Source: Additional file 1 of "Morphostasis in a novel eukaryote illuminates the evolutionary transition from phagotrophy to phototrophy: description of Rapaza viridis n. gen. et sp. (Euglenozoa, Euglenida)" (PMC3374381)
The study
The authors isolated a single-celled flagellate from a tide pool at Pachena Beach, British Columbia, and grew it with a green alga, Tetraselmis sp., as food. They describe its form, behaviour, ultrastructure and place in the euglenid tree.

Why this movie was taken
It is part of the basic description of the living cell, recording its body shape and flagella. Single-panel colour light microscopy of live, unlabelled, untreated cells (Zeiss Axioplan 2, QImaging MicroImager II camera). Colours are natural, with no fluorescent marker. The paper describes flagella emerging from the anterior end, a pigmented stigma in the anterior part, and green chloroplasts; green in a cell can be its own chloroplasts or those of eaten algae, and the feeding state here is not stated. Whether the cell is pressed by the cover glass is also not stated. Frame interval, playback speed and scale are not given, and no clock or scale bar is visible in the frames supplied; swimming cells measure about 10 to 38 µm long.

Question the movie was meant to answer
How do the cell body and the flagella behave over time in a living cell?

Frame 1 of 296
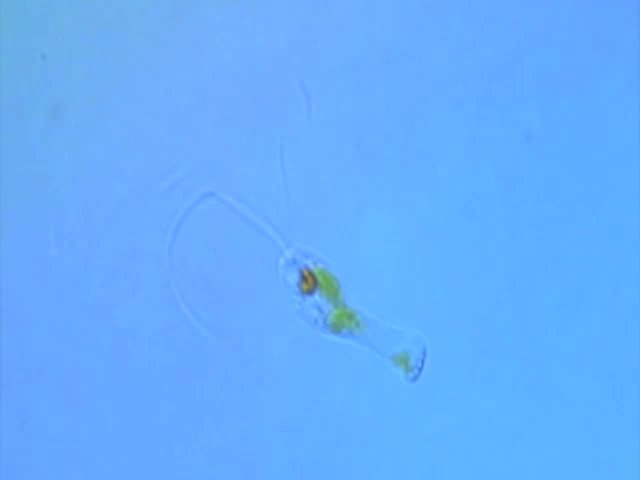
The system is a single euglenid, *Rapaza viridis*, whose body shape and flagellar beat are controlled by separate machinery. In euglenids generally, interlocking protein strips backed by microtubules lie beneath the plasma membrane. Where neighbouring strips can slide, the cell can swell, narrow and bend, a behaviour called metaboly. The flagella arise from an anterior pocket and are driven by axonemal dynein, usually alongside a stiffening paraxonemal rod. The carotenoid-rich stigma typically shades a nearby photoreceptor and so helps the cell steer by light. The movie asks how body and flagella behave over time in an untreated cell.

Here the cell is far from a simple spindle: a broad anterior tapers through a clear waist into a flared posterior end, probably one moment of metaboly, although a single frame cannot exclude a fixed or compressed shape. One long, thick flagellum leaves the anterior tip and sweeps back in a wide arc. A fainter filament rising from near the same place is probably the second flagellum, partly out of focus. The stigma sits just behind the tip. Chlorophyll-bearing bodies lie beside and behind it, with another isolated in the flared end; they could be the cell's own chloroplasts or eaten *Tetraselmis* material.

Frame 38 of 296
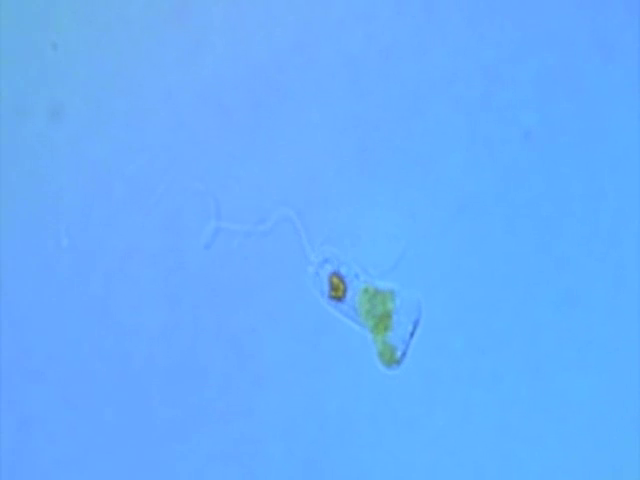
The cell is undergoing metaboly: it shortens by roughly a quarter while its bulk shifts backward. The posterior end widens first, then the waist fills in, leaving a wedge with a narrow anterior and a broad, blunt rear. This makes a fixed shape unlikely. Pellicle strips are probably sliding past one another, redistributing cytoplasm, although some rolling or tilting could exaggerate the shortening.

The chlorophyll-bearing bodies, first separated along the cell, close up into a nearly continuous mass in the rear half, as expected if cytoplasm carries them. The stigma stays near the anterior end, so it is probably held close to the flagellar pocket; its changed outline fits slight rolling.

The second filament is now clearly a shorter flagellum. It curls back over the body, extends outward, then lies back again, while the long one straightens forward and then bends into waves. Both reshape faster than the body, yet the cell barely travels, so this beating yields little net propulsion here.

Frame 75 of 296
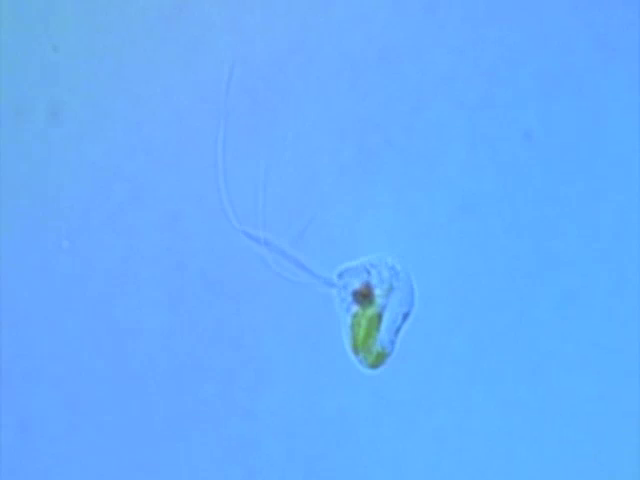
The cell carries on its metaboly, now shifting bulk forward. The narrow front of the wedge swells and draws back toward the rear, while the posterior tip hardly moves, leaving a compact, rounded cell with a broad anterior. Most of this happens early in the interval; later changes are gentler rounding. Sliding pellicle strips probably let the anterior surface widen as the cell shortens.

The cell also seems to roll, more than I suggested before. The stigma goes from an amber plate to a small dark body, and the chlorophyll-bearing mass narrows into a denser, elongated one, as expected if both turn edge-on and light crosses more pigment. The stigma now abuts that mass yet stays close to the flagellar base, supporting its link with the pocket.

The long flagellum passes from waves to a hook, then extends forward, straight near its base. The shorter one arches over the body, then swings forward, probably ending beside the long one. The cell still makes little headway.

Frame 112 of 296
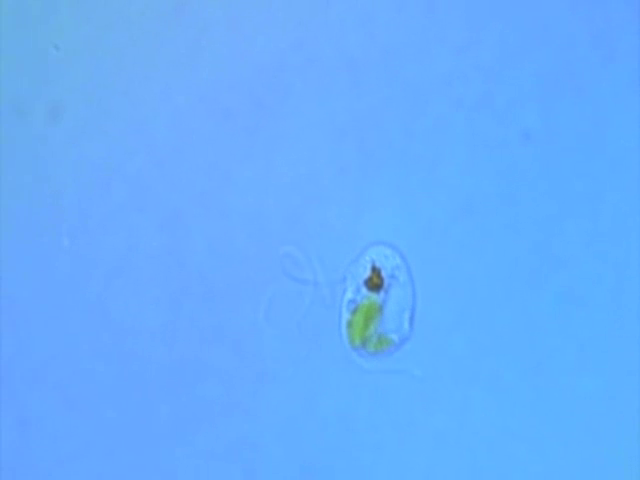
The cell rounds from its top-heavy, tapered shape into a smooth oval, with little change in length. The angular front becomes a dome within about the first ten frames, and the narrow posterior fills out later, in the second half of the interval. Pellicle strips are probably sliding back toward an even spacing, although a change of focus alters the outline and some rolling may contribute. The flagella now leave from one side, behind the dome, so the pocket opening no longer marks the foremost point of the cell.

The chlorophyll-bearing mass spreads into an L along the widening rear. A small gap separates it from the stigma again, so their earlier contact was probably partly overlap in projection.

The two flagella now behave differently. The shorter one swings back early, and its free end then trails past the posterior. The long one first holds an extended curve, then passes through a sharp hook and waves to tight loops. A short, straight rod crosses the long flagellum while both flagella are in view; it is joined to neither and is probably a loose particle or bacterium. The cell itself shifts only slightly.

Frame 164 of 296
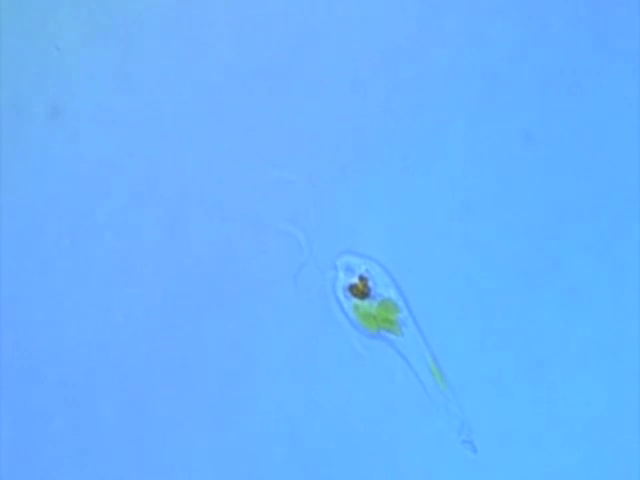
The cell now stretches out of its compact oval by drawing a long posterior tail, ending about twice as long. One rear corner sharpens first, grows into a cone, then extends into the tail; most of the length is gained in the first two thirds of the interval, while the flagellar base stays nearly in place and the anterior narrows modestly. Pellicle strips probably slide so that the rear surface becomes long and thin as cytoplasm moves into it. Some of the tail may have been foreshortened earlier and tilted into view. The oval was therefore a passing, contracted stage.

Most chlorophyll-bearing material stays in the broad anterior, but the foot of the earlier L separates from it, pales at the cone's base and is drawn into the tail as a thin piece. The stigma remains near the front, again tracking the flagellar base.

The long flagellum opens into a wide curve, then keeps looping and folding ahead of the cell; only in the last frame is just its near part clear. The shorter one swings outward early, then returns to trail along the flank. The stretch is mainly backward, so it gives little forward travel.

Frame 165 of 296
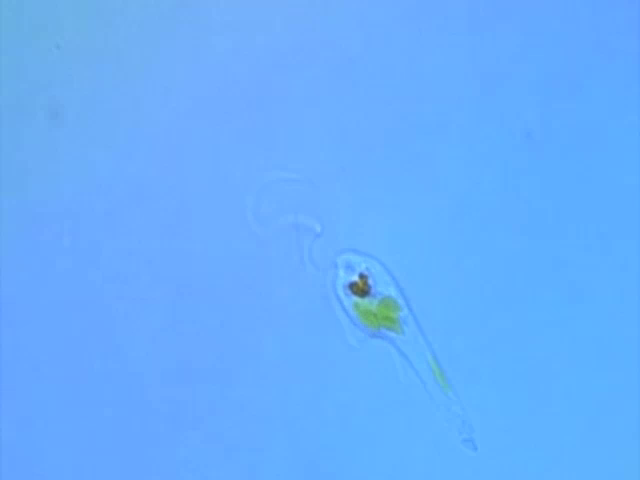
The flagella keep beating while the body holds its stretched shape, so across a single frame the two motions separate clearly in speed. The long flagellum, of which only the near part was clear, now shows a sharp bend just ahead of the cell and a wide open loop beyond it. Dynein-driven sliding of axonemal microtubules probably moves these bends along the shaft within one frame interval, although part of the loop may simply have come into focus. A fine filament along the flank, probably the shorter flagellum, also changes its curve slightly, too little to call a stroke.

The tail, stigma and chlorophyll-bearing bodies keep their positions. This does not show that metaboly has stopped, because pellicle sliding has so far reshaped the cell over many frames. The cell makes no measurable headway from this fragment of the beat.

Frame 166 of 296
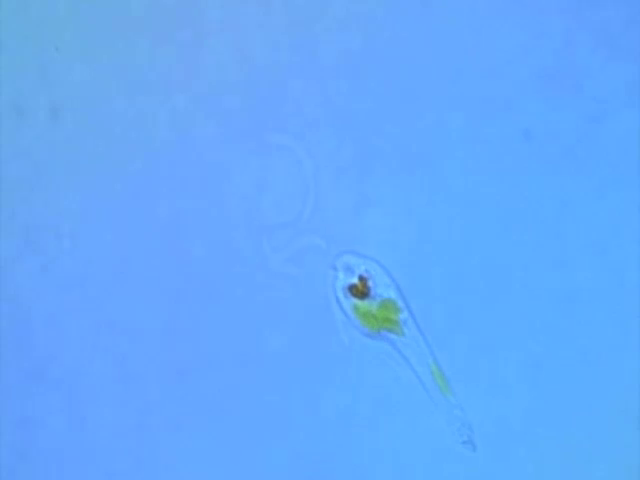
The long flagellum is still in active beat, and its outer part has swung into a new shape within one frame. The broad loop that bowed away from the cell's long axis is replaced by an arc bowed the opposite way and reaching farther forward, while the sharp bend ahead of the cell gives way to a shallower curve with a kink beyond it. Such a reversal is what alternating dynein activity on opposite sides of an axoneme would produce, although a three-dimensional loop rotating in view could look similar. Two frames cannot show whether bends run from base to tip or the reverse, or whether more than one beat passed between them.

The presumed shorter flagellum along the flank only grows fainter, probably by leaving focus. The tail, stigma and chlorophyll-bearing bodies hold their places, so this change in the beat neither visibly deforms the cell nor moves it forward.

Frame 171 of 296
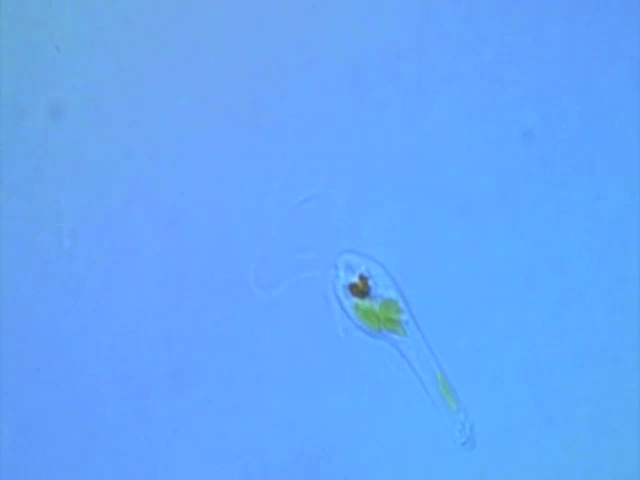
The flagella and the cytoplasm now show their different speeds within one short stretch. The long flagellum takes a new form in every frame: a U-shaped bend with a forward arc, a wave with a kink near the base, a folded, crossing shape, a forward loop, then a fainter U and arc again. That return suggests a repeating beat, but sampling is too coarse to give its period or the direction in which bends travel. The crossing could be overlap in projection, successive positions blended in one frame, or the loose rod seen earlier lying across the flagellum.

Meanwhile, metaboly continues slowly. The chlorophyll-bearing piece in the tail creeps steadily backward by about a twentieth of the cell's length, closing on the tip, which becomes blunter without advancing. Cytoplasm is therefore probably still moving into the tail, perhaps as pellicle strips slide there. The stigma and anterior hold position, and the presumed shorter flagellum stays along the flank. The vigorous beat still produces no visible headway.

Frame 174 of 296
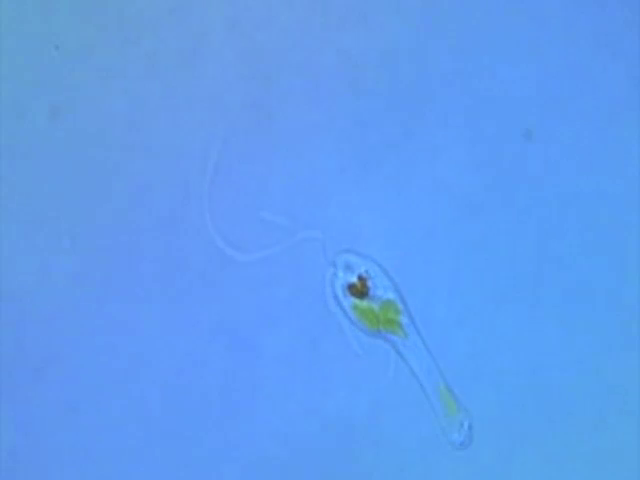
The posterior swells while the flagella keep beating, so metaboly has moved from drawing out the tail to filling its end. The tail tip rounds into a small bulb and the tail just ahead of it widens, without the tip advancing. The chlorophyll-bearing piece creeps a little farther toward it. Cytoplasm is probably still flowing backward as pellicle strips slide locally, although a change in focus and lighting sharpens this outline and may exaggerate the swelling. The stigma and main chlorophyll-bearing mass stay put.

The long flagellum deepens its U-shaped bend, forms a large forward loop with a tight curve near its base, then opens into a broad arc reaching well ahead. The shorter flagellum is active too: its trailing part hooks near the waist, then lies straighter along the flank, strengthening its identification as a flagellum. The detached piece near the waist is probably its far end, with the stretch between out of focus. The short, straight piece beside the long flagellum is more likely the loose rod than a part of either flagellum. The anterior still makes no headway.

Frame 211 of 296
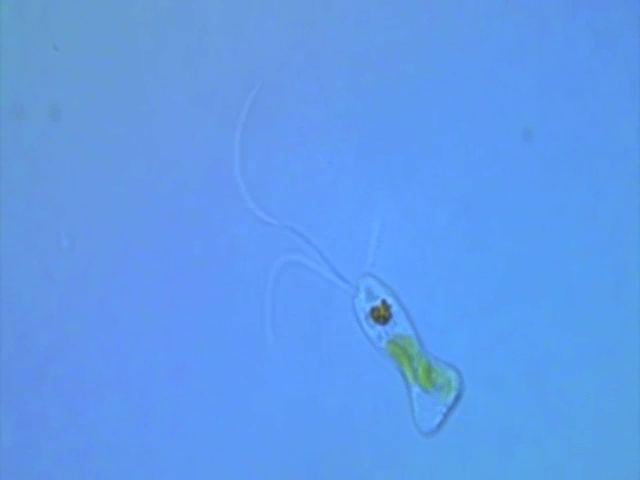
The cell is pulling its drawn-out tail into a broad posterior, shortening steadily by about a quarter. The tail end retracts first, while the anterior stays in place; the anterior then draws back too. The end bulb flares mainly on one flank while the waist stays narrow, and the anterior slims as the rear becomes triangular, so the widest part of the cell passes from the front to the rear. Pellicle strips are probably sliding to widen the rear surface while cytoplasm is displaced into it. The form resembles the first frame, so this metaboly appears to revisit similar shapes.

The chlorophyll-bearing bodies show that transfer. One stretches thin as it enters the waist and reaches the flare, the other follows, and together they nearly meet the piece already there. The stigma stays near the flagellar pocket as clear cytoplasm opens behind it.

The shorter flagellum makes a full excursion early: it bows off the flank, swings straight out to the side, then sweeps back to trail along the cell. Late on it peels away again and arches out beside the long flagellum. The long flagellum alternates between loops or tight curls and an extended posture held over several frames, even while the shorter one moves, so the two can act independently. A short filament across the tip is probably the loose rod, because both flagella are visible apart from it. The anterior retreats, so beating still gives no headway.

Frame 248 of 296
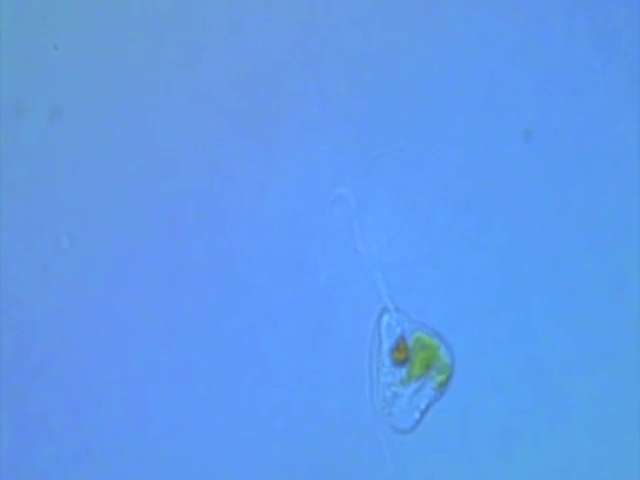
The cell continues to contract, shortening steadily by about another quarter as its anterior draws back and its posterior tip swings slightly sideways. The rear flare spreads forward along one flank and absorbs the waist, so the bulge moves from the rear toward the middle, while the opposite flank stays almost straight, leaving a lopsided, broad-bellied body. Pellicle strips are probably sliding unequally on the two sides, although rolling could also create the asymmetry: the stigma narrows to an edge-on sliver, then broadens into a paler amber plate.

The chlorophyll-bearing bodies first merge into one compact mass that stays near the bulge. The stigma retreats with the flagellar base until it lies beside this mass. Its distance from the base grows by only about a fifth as the front narrows to a point, which again suggests a tie, perhaps a flexible one, to the pocket region.

The shorter flagellum completes another stroke: its arch straightens sideways, bends sharply, sweeps rearward, then lies along the flank with its end past the posterior. During the first part of that stroke the long flagellum holds its extended posture; it then passes through loops and folds to a terminal hook, without producing headway. The loose rod stays near the tip, then parts from it, which fits a particle that is not attached to the cell.

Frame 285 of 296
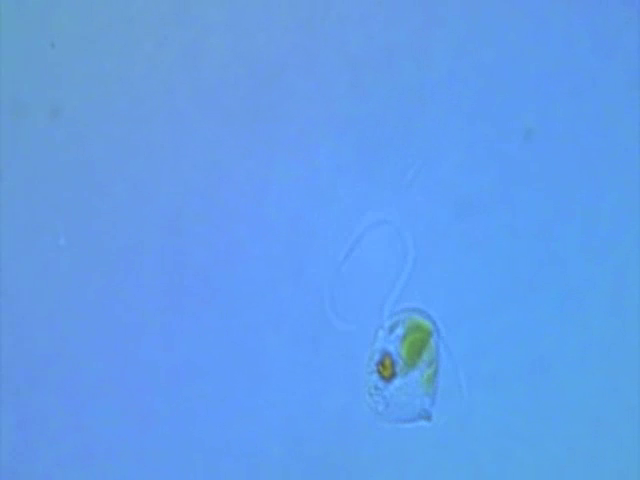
The cell rounds into a compact oval, then begins to reshape its rear. The side bulge shrinks as the anterior fills into a dome beside the flagellar base and the posterior broadens, with only slight shortening. Late on, the rear flattens and one corner sharpens into a dark point. Pellicle strips are probably evening out their spacing, then pulling locally on that corner. A similar sequence came before the earlier tail, so the cell may be starting another extension, but none is visible yet.

The main chlorophyll-bearing mass moves forward into the dome, leaving a smaller piece along the flank and clear cytoplasm behind. The stigma separates from that mass and ends slightly closer to the flagellar base than before, within the range seen so far, so a loose tie to the pocket region remains likely.

The shorter flagellum bows away from one flank, swings forward beside the long one, then crosses to trail along the opposite flank, so it is not confined to one side. The long flagellum goes from a forward arc through an S-bend to a nearly closed loop. The cell still makes no headway.

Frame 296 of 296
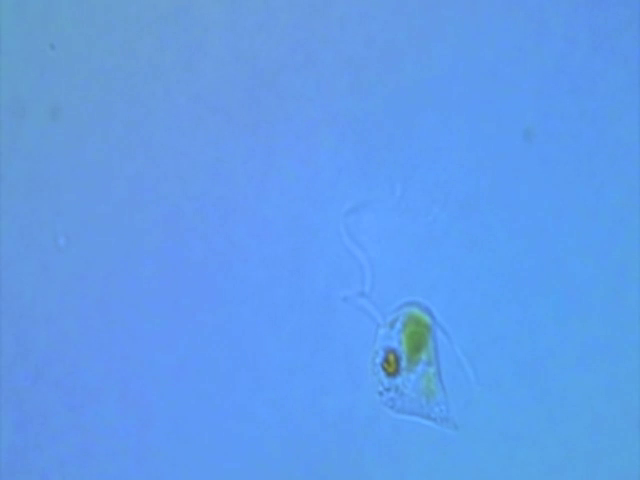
The cell has begun a second posterior extension, which supports the earlier suspicion that the sharpened corner was the start of a new tail. That corner is drawn steadily outward into an oblique cone, and the rear edge tilts with it while the dome and flagellar base stay nearly in place. Pellicle strips are probably sliding locally to lengthen this part of the surface. Granular cytoplasm now reaches into the cone, and the pale chlorophyll-bearing piece on that flank shifts slightly backward, whereas the main mass and stigma stay forward. The repeat suggests metaboly cycles through contraction, rounding and extension, although the movie ends before a full tail forms.

The shorter flagellum keeps trailing along the flank, bowing out and back. The long one passes from loop to hook to U-bend while its basal part swings across, ending in a sharp kink near the cell and a zigzag beyond. The stub at that kink may be overlap or frame blending. The cell still gains no headway.

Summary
*Rapaza viridis* reshapes its body slowly by metaboly while two flagella move much faster. In euglenids generally, sliding pellicle strips allow metaboly (PMC6283989) and dynein bends the flagella (PMC8075587); neither is visible here. Times are frame numbers because no interval is given.

The cell began elongated, with a waist and flared rear (frame 1), contracted to a wedge (frame 38), then a compact, top-heavy form (frame 75) and an oval (frame 112). One rear corner then drew out into a tail that doubled the cell's length (by frame 164); its tip swelled (frame 174) and widened into a flare (frame 211). The cell shortened again into a lopsided body (frame 248), rounded (frame 285) and began a second tail (frame 296). Chlorophyll-bearing bodies shifted and changed outline, probably carried by cytoplasm, while the stigma stayed near the flagellar base. The long flagellum kept looping, hooking and straightening, and at times held an extended posture; the shorter one made repeated strokes between trailing along the body and swinging forward. Neither produced visible forward swimming.

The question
The movie answers the question clearly in form and only partly in mechanism. The body is highly deformable: it cycles through contraction, rounding and posterior extension, as frames 1, 112, 166, 211 and 296 show, although rolling and focus exaggerate some changes. Two unequal flagella arise from the anterior and move differently. The long one mostly works ahead of or beside the front (frames 166 and 211), while the shorter one often trails along the body (frame 296), peels off and sweeps back (frames 178–188 and 205–225). They can act independently: the long one nearly holds still during much of these strokes. Frames 164 to 166 show the flagella changing shape while the body holds still. A third, short filament near the flagella is unattached and probably a loose particle. Beat frequency, bend direction and real speeds cannot be measured, and one non-swimming cell cannot represent normal swimming.

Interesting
1. Metaboly may move the cell backward. In both contractions the bulge travelled from the rear toward the front (frames 1–75 and 204–262). Euglenoid movement is described elsewhere as a wave from anterior to posterior that moves the cell forward (PMC6283989), so the opposite wave could drive it rearward. Between the two ovals (frames 112 and 276) the cell shifted rearward by a little over half its oval length. Confidence is low to moderate: the loose rod moved in another direction, which argues against stage drift alone, but flagellar flow may carry it. Beads on the glass and in the water, tracked with many cells, would test it.

2. Tail growth may start at a defined site. A sharpened rear corner preceded both extensions, suggesting local control of strip sliding, perhaps by calcium. The repeat is clear, but whether it is the same corner, and the cause, are unknown. Surface-labelled strips and calcium imaging or chelation could tell.

3. The stigma may be loosely tethered near the flagellar pocket, keeping its light shading useful while the body deforms. It stayed near the flagellar base as the chlorophyll-bearing bodies moved more freely, but the distance was not constant and grew when the front narrowed (frames 211–248); rolling may add to this. Confidence is moderate. Three-dimensional tracking, electron tomography and microtubule disruption would test this.

